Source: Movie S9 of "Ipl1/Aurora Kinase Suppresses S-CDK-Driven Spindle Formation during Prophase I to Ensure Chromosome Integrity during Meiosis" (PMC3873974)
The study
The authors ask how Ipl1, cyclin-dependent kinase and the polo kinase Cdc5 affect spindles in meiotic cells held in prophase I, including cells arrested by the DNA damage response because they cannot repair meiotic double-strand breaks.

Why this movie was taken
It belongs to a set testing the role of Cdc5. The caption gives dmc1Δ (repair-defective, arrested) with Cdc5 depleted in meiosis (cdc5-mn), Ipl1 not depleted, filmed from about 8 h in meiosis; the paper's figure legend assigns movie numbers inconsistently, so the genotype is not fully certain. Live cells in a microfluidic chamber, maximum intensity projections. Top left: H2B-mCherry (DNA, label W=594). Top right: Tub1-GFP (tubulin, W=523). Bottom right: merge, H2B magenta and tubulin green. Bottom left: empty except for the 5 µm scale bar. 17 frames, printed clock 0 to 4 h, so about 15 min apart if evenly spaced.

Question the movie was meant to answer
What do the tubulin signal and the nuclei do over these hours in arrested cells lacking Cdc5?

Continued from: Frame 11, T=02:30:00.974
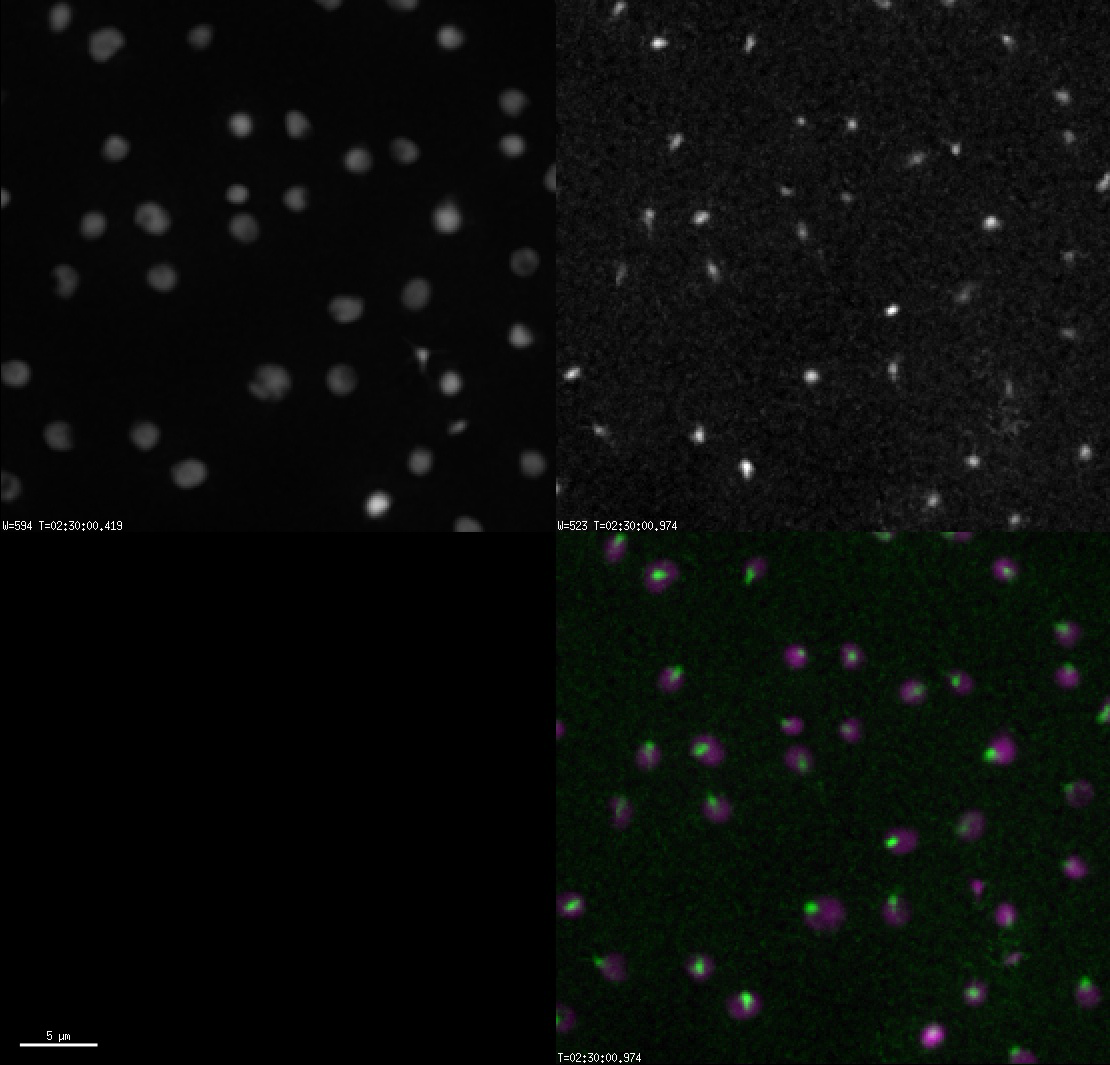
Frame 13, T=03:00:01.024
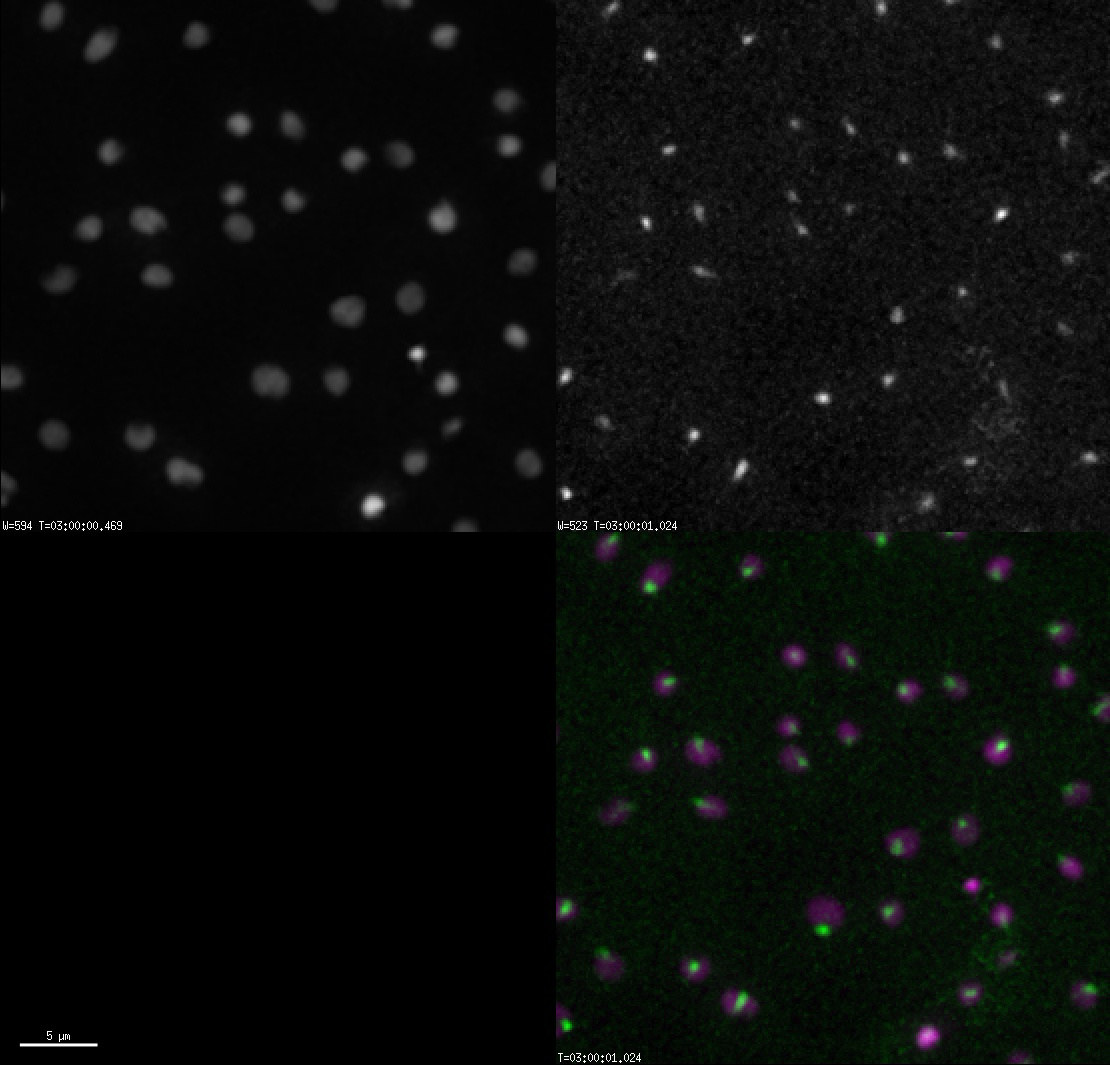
The cells hold prophase arrest into the third hour, with single nuclei, no long spindle and arrays still travelling around them. In the largest nucleus the array moved about 1.5 µm from one side to another edge, mostly beyond the H2B signal, as the chromatin lost its lobes. Another nucleus's array crossed to the opposite end in the last 15 minutes.

The most informative cell has two chromatin lobes with a bar about 1.2 µm long in the cleft between them. Segregating chromatin should separate along a spindle, but these lobes flank the bar, so a rigid bundle or short spindle probably displaces chromatin, unless it lies over a groove. Another strong array dimmed and became irregular, which could be microtubule turnover or a change of depth.

The spiked nucleus is rounder and brighter again, still without a Tub1 focus. This follows the focus shifts seen across the field, so its repeated change of shape says nothing about its health; its compact chromatin and lack of an array are what suggest a failing cell.

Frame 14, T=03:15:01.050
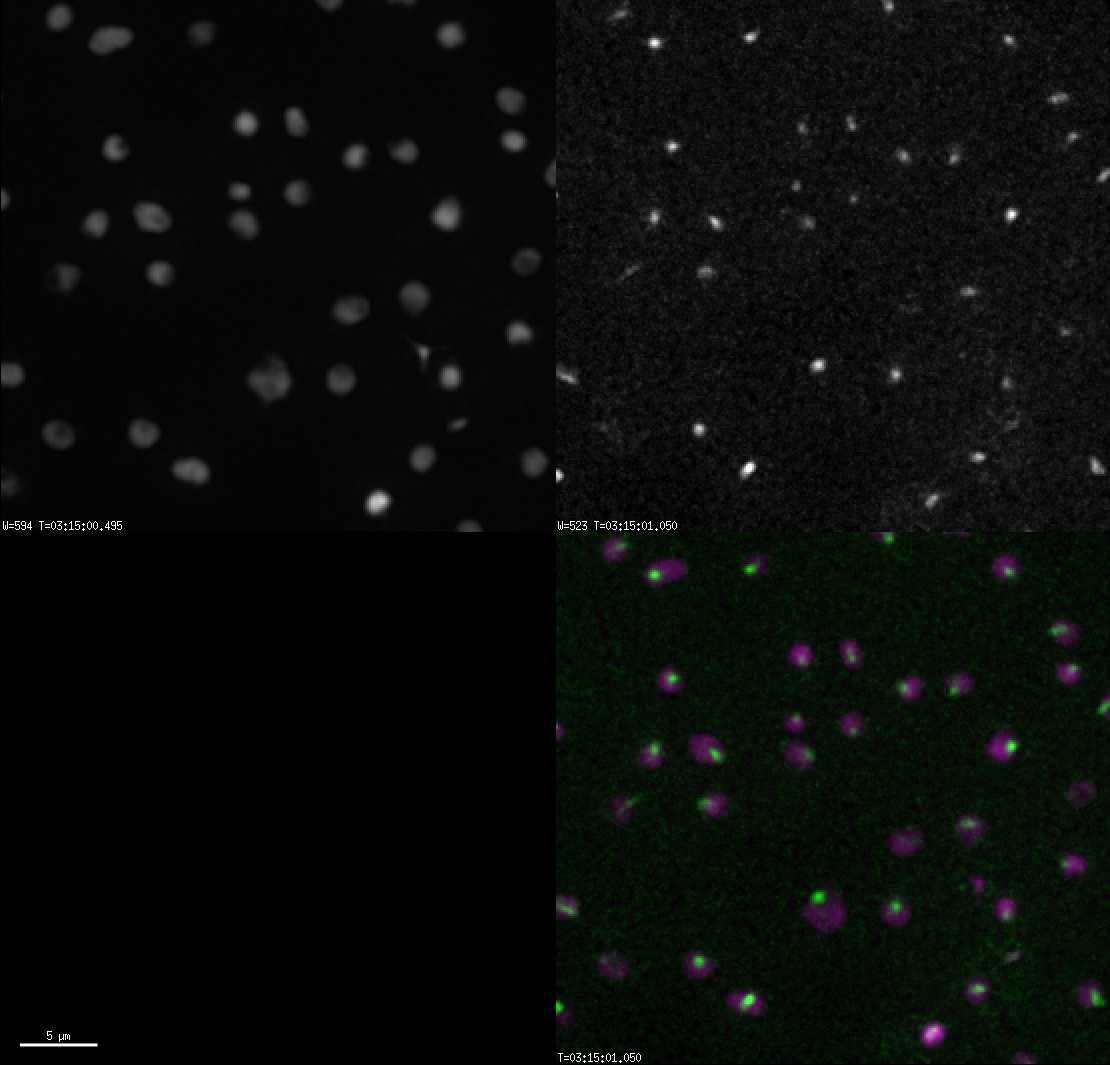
The cells remain in prophase arrest, and the chromatin deformation again proves reversible. In the two-lobed nucleus the cleft has largely closed and its array has shortened to about 1 µm or tilted, so the lobes were not segregating. Another nucleus has stretched to about 3 µm with its array at one end; an anaphase spindle would lie between separating masses. The largest nucleus's array crossed about 2 µm to the opposite edge as its H2B outline became bumpy. Force on the envelope or pole bodies probably continues.

The large nucleus whose array was dimming has no distinct Tub1 focus at this moment, and two nuclei with weaker arrays show only haze or no clear signal while their H2B looks ring-like. These three nuclei are also dimmer in H2B, as they were at 1:15 when their foci were faint, and the small condensed nucleus looks spiked in both frames. A slight focus shift therefore explains the missing foci better than microtubule loss.

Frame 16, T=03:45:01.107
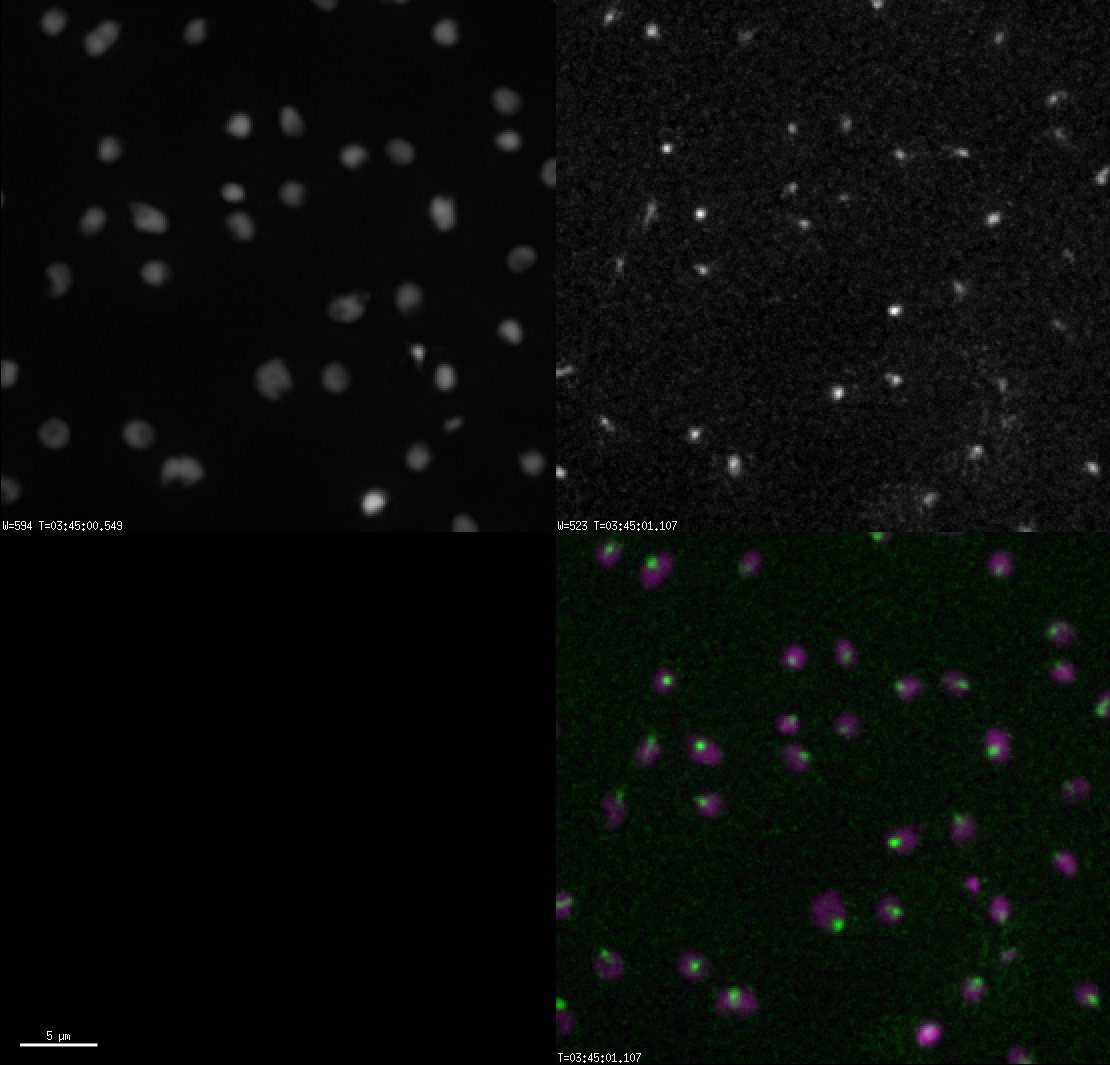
The cells remain in prophase arrest, with single nuclei and no elongating spindle. The large nucleus that had no distinct Tub1 focus had a bright array at one edge 15 minutes later and keeps it, and the two weaker nuclei show foci again. The strong array returned at nearly its full earlier brightness as focus recovered, so it was most probably out of focus, although rapid regrowth from persistent pole bodies cannot be excluded. That nucleus has also put out a thin chromatin protrusion on the side away from its array.

In the largest nucleus, the array moved nearly 2 µm from one edge to the side and then about 1 µm further, to nearly the opposite edge. This fits travel along the envelope or whole-nucleus rotation, though the path between frames is unknown. Another bright array also moved round its nucleus.

The two-lobed nucleus has reopened its cleft as its bar turned upright, with the bar again between the lobes and across their axis. A stiff bundle or short spindle probably displaces chromatin there, because a segregating spindle would point toward the lobes. One weaker array now forms a streak about 2 µm long, but most such streaks have been transient before.

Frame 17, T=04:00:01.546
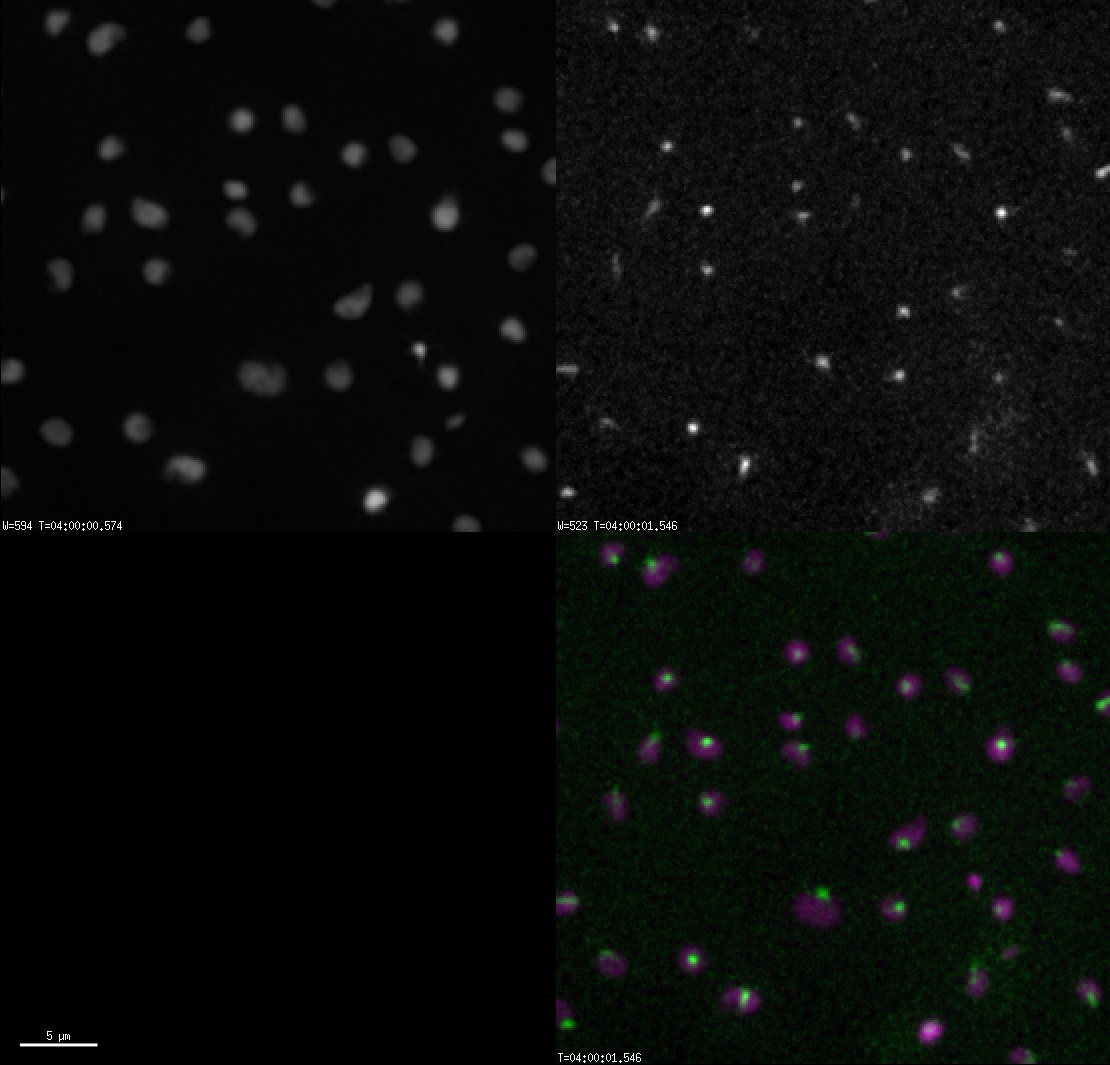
The cells end the four hours still in prophase arrest: every traceable nucleus holds one chromatin mass and no spindle elongates. If the genotype is right, the arrest persists without Cdc5, while nuclear movement continues to the end. In the largest nucleus, the array crossed about 2 µm to the opposite edge, beyond the H2B signal, as the chromatin widened from about 2.7 to 3.4 µm. In another nucleus the protrusion on the side away from the array grew into a broad tail, so microtubules at the array need not be the only source of force; actin-driven telomere movement is a plausible contributor. Three large nuclei end about a third brighter in H2B than they began, while ordinary nuclei hardly changed, so these cells may be compacting chromatin or adding histone.

The two-lobed nucleus keeps its upright bar, now brighter, while its cleft partly closes, again arguing against segregation. The streak I noted is still about 2 µm long, and several other weak arrays have become streaks, consistent with microtubule turnover or reorientation. Stable short spindles remain possible in the brightest cells; without a pole-body marker, the movie rules out sustained elongation but not slight pole separation.

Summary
In budding yeast, microtubules grow from spindle pole bodies embedded in an intact nuclear envelope. In prophase I the duplicated poles stay linked for hours [PMC5487077]; Ndt80 later induces Cdc5 and M-phase cyclins, and a bipolar spindle forms. Unrepaired breaks in dmc1Δ cells restrain Ndt80.

From 0:00 to 4:00 every traceable nucleus kept one H2B mass, and no spindle elongated. Array length stayed near 0.8 µm (median, full width at half maximum) throughout. From 0:30 the brightest arrays were often bars about 1 µm long that turned, shortened or became round without lasting growth. Arrays also travelled around some nuclei, most clearly in the largest from 1:00, while most ordinary nuclei moved theirs only a few tenths of a micrometre between frames. Chromatin became lobed and recovered (2:00–3:15) or was drawn into a tail (3:30–4:00). Force on the envelope or pole bodies probably drives both. Three nuclei lacked clear foci at 3:15 and showed them again by 3:45, most probably because focus shifted. Lasting changes were few: one streak became a bright compact focus from 2:00, three large nuclei gained about a third in H2B brightness, and one condensed, probably failing cell lost over half its Tub1 brightness.

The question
The movie answers this largely. If the genotype is right, arrested cells lacking Cdc5 keep single nuclei and short, mobile microtubule arrays, and build no long spindle over four hours. Companion movies, taking their captions as given, support this reading. A dmc1Δ cdc5-mn movie at 12 h looks the same, with no array above 1.5 µm. With Ipl1 depleted in dmc1Δ, half the arrays already exceed 1.5 µm in the first frame and some reach 4 µm; with Ipl1 and Cdc5 both depleted, at 12 h, spindles of 2–5 µm form and chromatin separates in some cells. The present cells therefore behave as if Ipl1 is still there, which agrees with the caption. A dmc1Δ movie with Cdc5 also shows one compact focus per nucleus, so Cdc5 loss changes nothing obvious here. Bars at 1:00, 2:00 and 4:00 could still be stable short spindles or bundles from unseparated poles, which projections without a pole-body marker cannot separate. Dim streaks reach about 2 µm; most are brief, but one nucleus keeps one of about 1–1.7 µm from 1:15 to 3:30 without steady growth.

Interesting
Nuclei deform reversibly while arrays travel up to about 2 µm between frames. Actin-driven telomere movement, known to deform the envelope [PMC8656277], or cytoplasmic microtubules could supply the force. I am confident of the movement but not its cause. Latrunculin, nocodazole or csm4Δ, with an envelope marker and imaging every few seconds, would distinguish them.

One nucleus has two chromatin lobes flanking a bar that lies across their axis (3:00, 3:45, 4:00). A stiff bundle or short spindle may displace chromatin, or simply lie over a groove. I am moderately sure that this is not segregation. Three-dimensional imaging with pole-body and kinetochore markers would test it.

The strongest arrays mostly belong to large nuclei, which by the end also hold roughly 1.4–2 times the projected H2B of ordinary ones. Extra chromosome sets or pole bodies could raise both, or these cells may differ in arrest stage. The association is clear but rests on about six cells, and projections do not measure total DNA. DNA content, pole-body counts and a Zip1 marker would help.

